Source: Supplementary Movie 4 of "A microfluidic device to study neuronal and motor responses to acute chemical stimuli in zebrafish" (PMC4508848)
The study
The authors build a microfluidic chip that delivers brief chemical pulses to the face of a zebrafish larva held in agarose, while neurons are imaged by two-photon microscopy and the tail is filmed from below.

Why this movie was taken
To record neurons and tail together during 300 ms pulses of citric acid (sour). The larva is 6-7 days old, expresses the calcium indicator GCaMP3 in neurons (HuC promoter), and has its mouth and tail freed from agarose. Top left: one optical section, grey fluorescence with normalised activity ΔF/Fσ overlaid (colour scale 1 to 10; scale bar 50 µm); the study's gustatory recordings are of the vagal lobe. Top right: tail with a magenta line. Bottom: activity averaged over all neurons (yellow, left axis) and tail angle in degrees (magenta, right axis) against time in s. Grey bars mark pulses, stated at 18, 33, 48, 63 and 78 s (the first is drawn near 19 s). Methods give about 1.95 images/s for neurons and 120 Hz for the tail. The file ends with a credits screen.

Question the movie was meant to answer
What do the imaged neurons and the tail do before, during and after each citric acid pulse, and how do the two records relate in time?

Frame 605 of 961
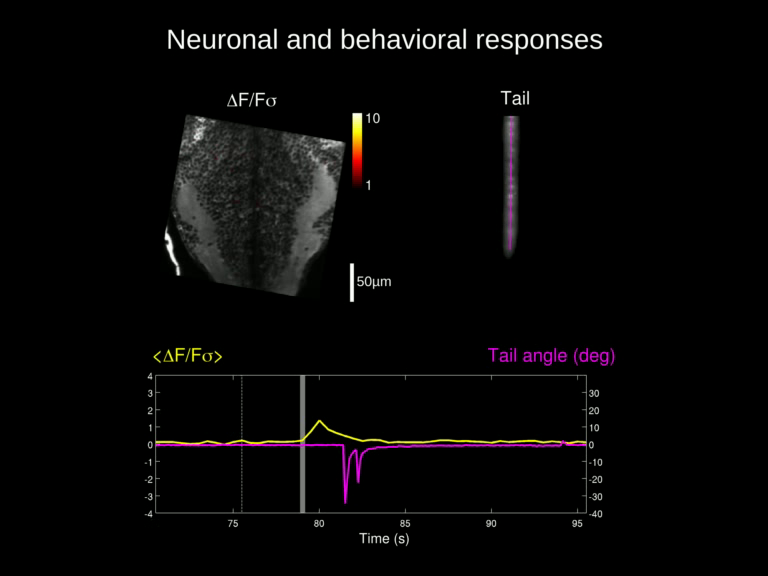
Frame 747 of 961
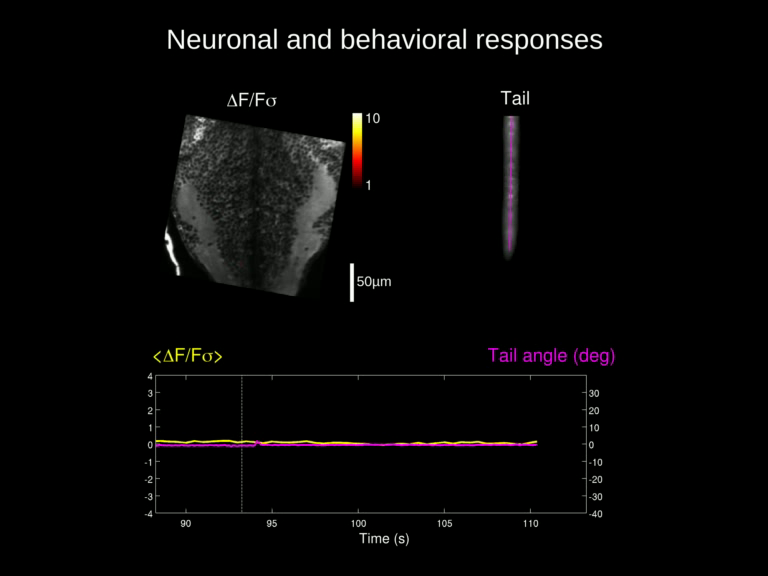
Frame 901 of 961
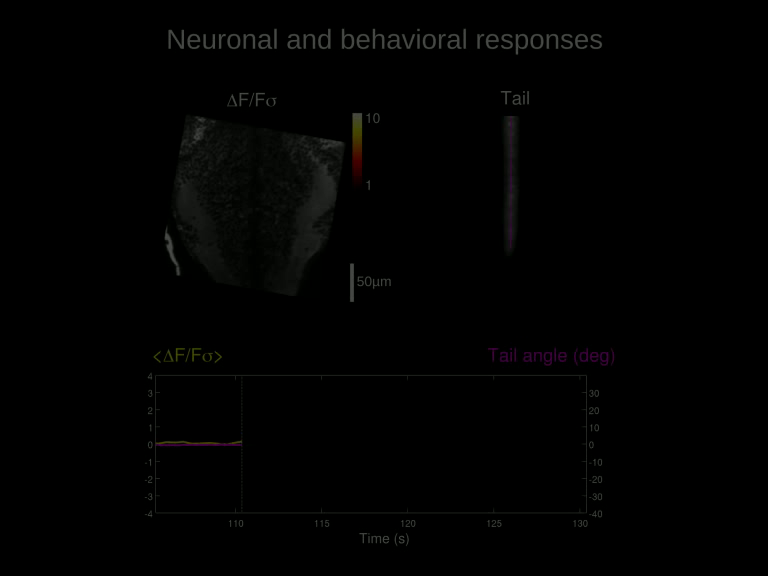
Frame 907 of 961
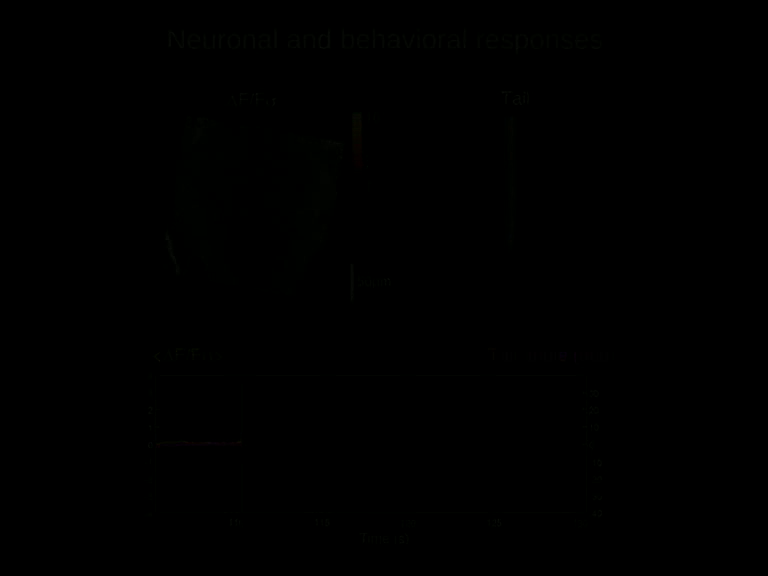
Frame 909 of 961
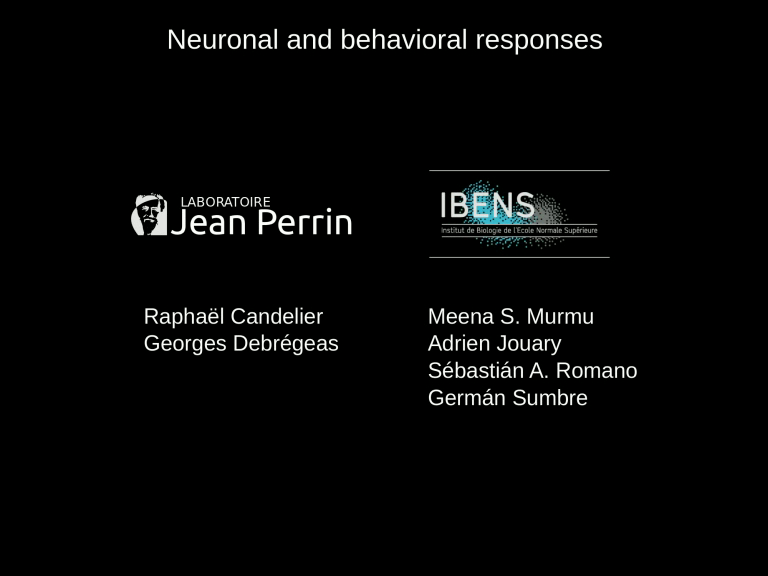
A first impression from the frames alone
The only tail movement outside the listed pulses comes when a sixth pulse would have been due. Seen in frames: the tail is still before every pulse and after the series, except for a twitch of about 2° that several views of the graph place near 94.2 s. The drawn bars are 15 s apart, so a sixth would fall near 94 s. The twitch comes about 0.2 s after that time, close to the shorter bend delays after real bars (about 0.2 to 0.5 s for pulses one to four). My notes called it spontaneous and missed this match. Established knowledge: larval zebrafish can show rhythmic activity entrained by repeated visual stimuli that outlasts the stimulation. Inference: this could be a weak omitted-stimulus response, with the larva having learned the 15 s rhythm. It could also be an unlisted or acid-free valve event felt as a flow change, or coincidence. It is one small event, the neuronal mean shows no clear rise, and the rostral groups stay quiet. The next due time, near 109 s, brings no tail movement.

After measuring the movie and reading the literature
Post-series tail twitch matches sixth-pulse time, probably by chance
After five evenly spaced acid pulses one larva made a single quick tail twitch almost exactly when a sixth pulse would have come, but nothing followed at the next due time, its shape differs from real responses, and one event cannot show timing memory, so it is most likely an ordinary spontaneous movement.

The tests that would settle the cause cannot be run here: there is no valve log, no jittered or water-only series in this movie, and only one larva and one event.

What is seen is firm. Between pulses this larva hardly moves. Its tail trace has six excursions above 0.5 degrees: five after acid pulses and one at 94.06-94.31 s, after the series. In the tail image the mid-tail bows at frame 755 and is nearly straight by frame 757, with frame differences 23-25 robust SD above the median.

The timing holds too. The drawn bars put a sixth pulse near 93.93 s; the twitch starts about 0.1 s later. Delays after real bars are about 0.18, 0.29, 0.29, 0.52 and 2.38 s, with about 0.1 s uncertainty. The 0.2 s in the original note is the peak. But only 1 of 2 due times is followed by movement: nothing happens at 109 s.

The movement does not look like a weak copy of the taste response. Evoked flips bend the tail to one side, most at the tip; the twitch bows the middle with the tip on axis, so the plotted 2 degrees understates it (one bent frame). The vagal lobe lit up after 5 of 5 pulses, including the fifth before the tail moved, yet shows no coloured neurons and no rise at 94 s. An unlisted acid pulse is thus unlikely. A buffer or flow event is not excluded, because buffer gives no vagal response. Slow imaging could also miss weak activity.

A random event lands within 0.5 s after a grid time in 3.3% of cases. At the paper's approximate spontaneous rate, the chance at either due time is 1.4%, or 8% in a 3 s window. These are post hoc.

Movie 3 stops when its sixth pulse would fall, but shows four small twitches before its first pulse, and its caption calls such bursts spontaneous. Of five trains in Fig. 4a, one (500 ms) has a neuronal peak and small tail deflection at the sixth slot; four do not. Fig. 2e has 0 of 3 citric acid trains with a clear sixth response. Against my reading, small bumps overlap that slot in 2 of 3 L-proline trains of Fig. 3b, though similar bumps occur elsewhere.

The observation is right; the omitted-stimulus reading is untested. The likeliest account is an ordinary spontaneous twitch, a kind the source paper (PMC4508848) already reports. Only the coincidence of one twitch with one due time is new.

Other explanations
(1) Omitted-stimulus or entrained response, about 8%. For: phase within about 0.1-0.2 s; the only clear off-pulse movement in about 110 s; in the 500 ms train of Fig. 4a a neuronal peak with a small tail deflection one interval after the last line (last line 663.5, spacing about 17.9, peak about 681.5 in view pixels), and another tail event slightly before a seventh slot; bumps in 2 of 3 L-proline trains. Against: five pulses only; nothing at 109 s; 4 of 5 Fig. 4a trains lack it; that fish also moves off the grid. (2) Unlisted or acid-free valve event, about 7%. For: phase; no log available; the Fig. 4a sixth peak could be an undrawn pulse. Against an acid pulse: 5 of 5 acid pulses here drove vagal activity, the fifth before the tail moved, and none is seen at 94 s. Buffer gave no measurable vagal response, so a buffer or flow event is not excluded. (3) Postural reset, about 5%: the tail was still about 0.3-0.4 deg off baseline after pulse five and returns in one step at the twitch. The step is seen; that it is the cause is untested. (4) Tracking, splice or motion artefact, under 1%: the raw tail image bends. The brain-drift check returned exactly zero in every frame, so the displayed grey image is probably a still and the check says nothing.

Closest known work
PMC4508848 (source, opened): nearest. It reports and plots spontaneous tail movements outside pulses; it does not discuss timing to a missing pulse. PMC6021757 (opened, keyword passage only): review of tectal spontaneous activity; activation of some spontaneous assemblies is associated with tail movements, a similar unprompted movement but another brain region; the passage returned has nothing on rhythm. PMC5444900 (abstract in a check, not opened): larvae learn to swim to a visual cue before touch; learned, but cued and paired. PMC5605521 (abstract in a check, not opened): conditioned heart slowing in late larvae; same difference. Entrained tectal rhythms after repeated visual stimuli (Sumbre and colleagues, 2008) are recalled from memory; searches 26, 34 and 38 did not return that paper, so it is an untested lead. What is left as new: only the coincidence of one twitch with one due time.

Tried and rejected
Hidden acid pulse: no coloured neurons and no rise of the mean at 94 s; limit: GCaMP3 at 1.95 images/s can miss brief weak activity. Tracking artefact: the raw image bends. Missed twitches: none above 0.5 deg in the rebuilt trace. Repeat at 109 s: none. Brain drift: uninformative. Movie 3 frame differencing was spoiled by periodic compression and an offset time base, so its plotted trace and caption were used. Consistent sixth-slot response in printed trains: not found, but read by eye from low-resolution figures; Fig. 4a 1 of 5, Fig. 2e citric acid 0 of 3, Fig. 3b citric acid no clear peak in 3, L-proline small overlapping bumps in 2 of 3.

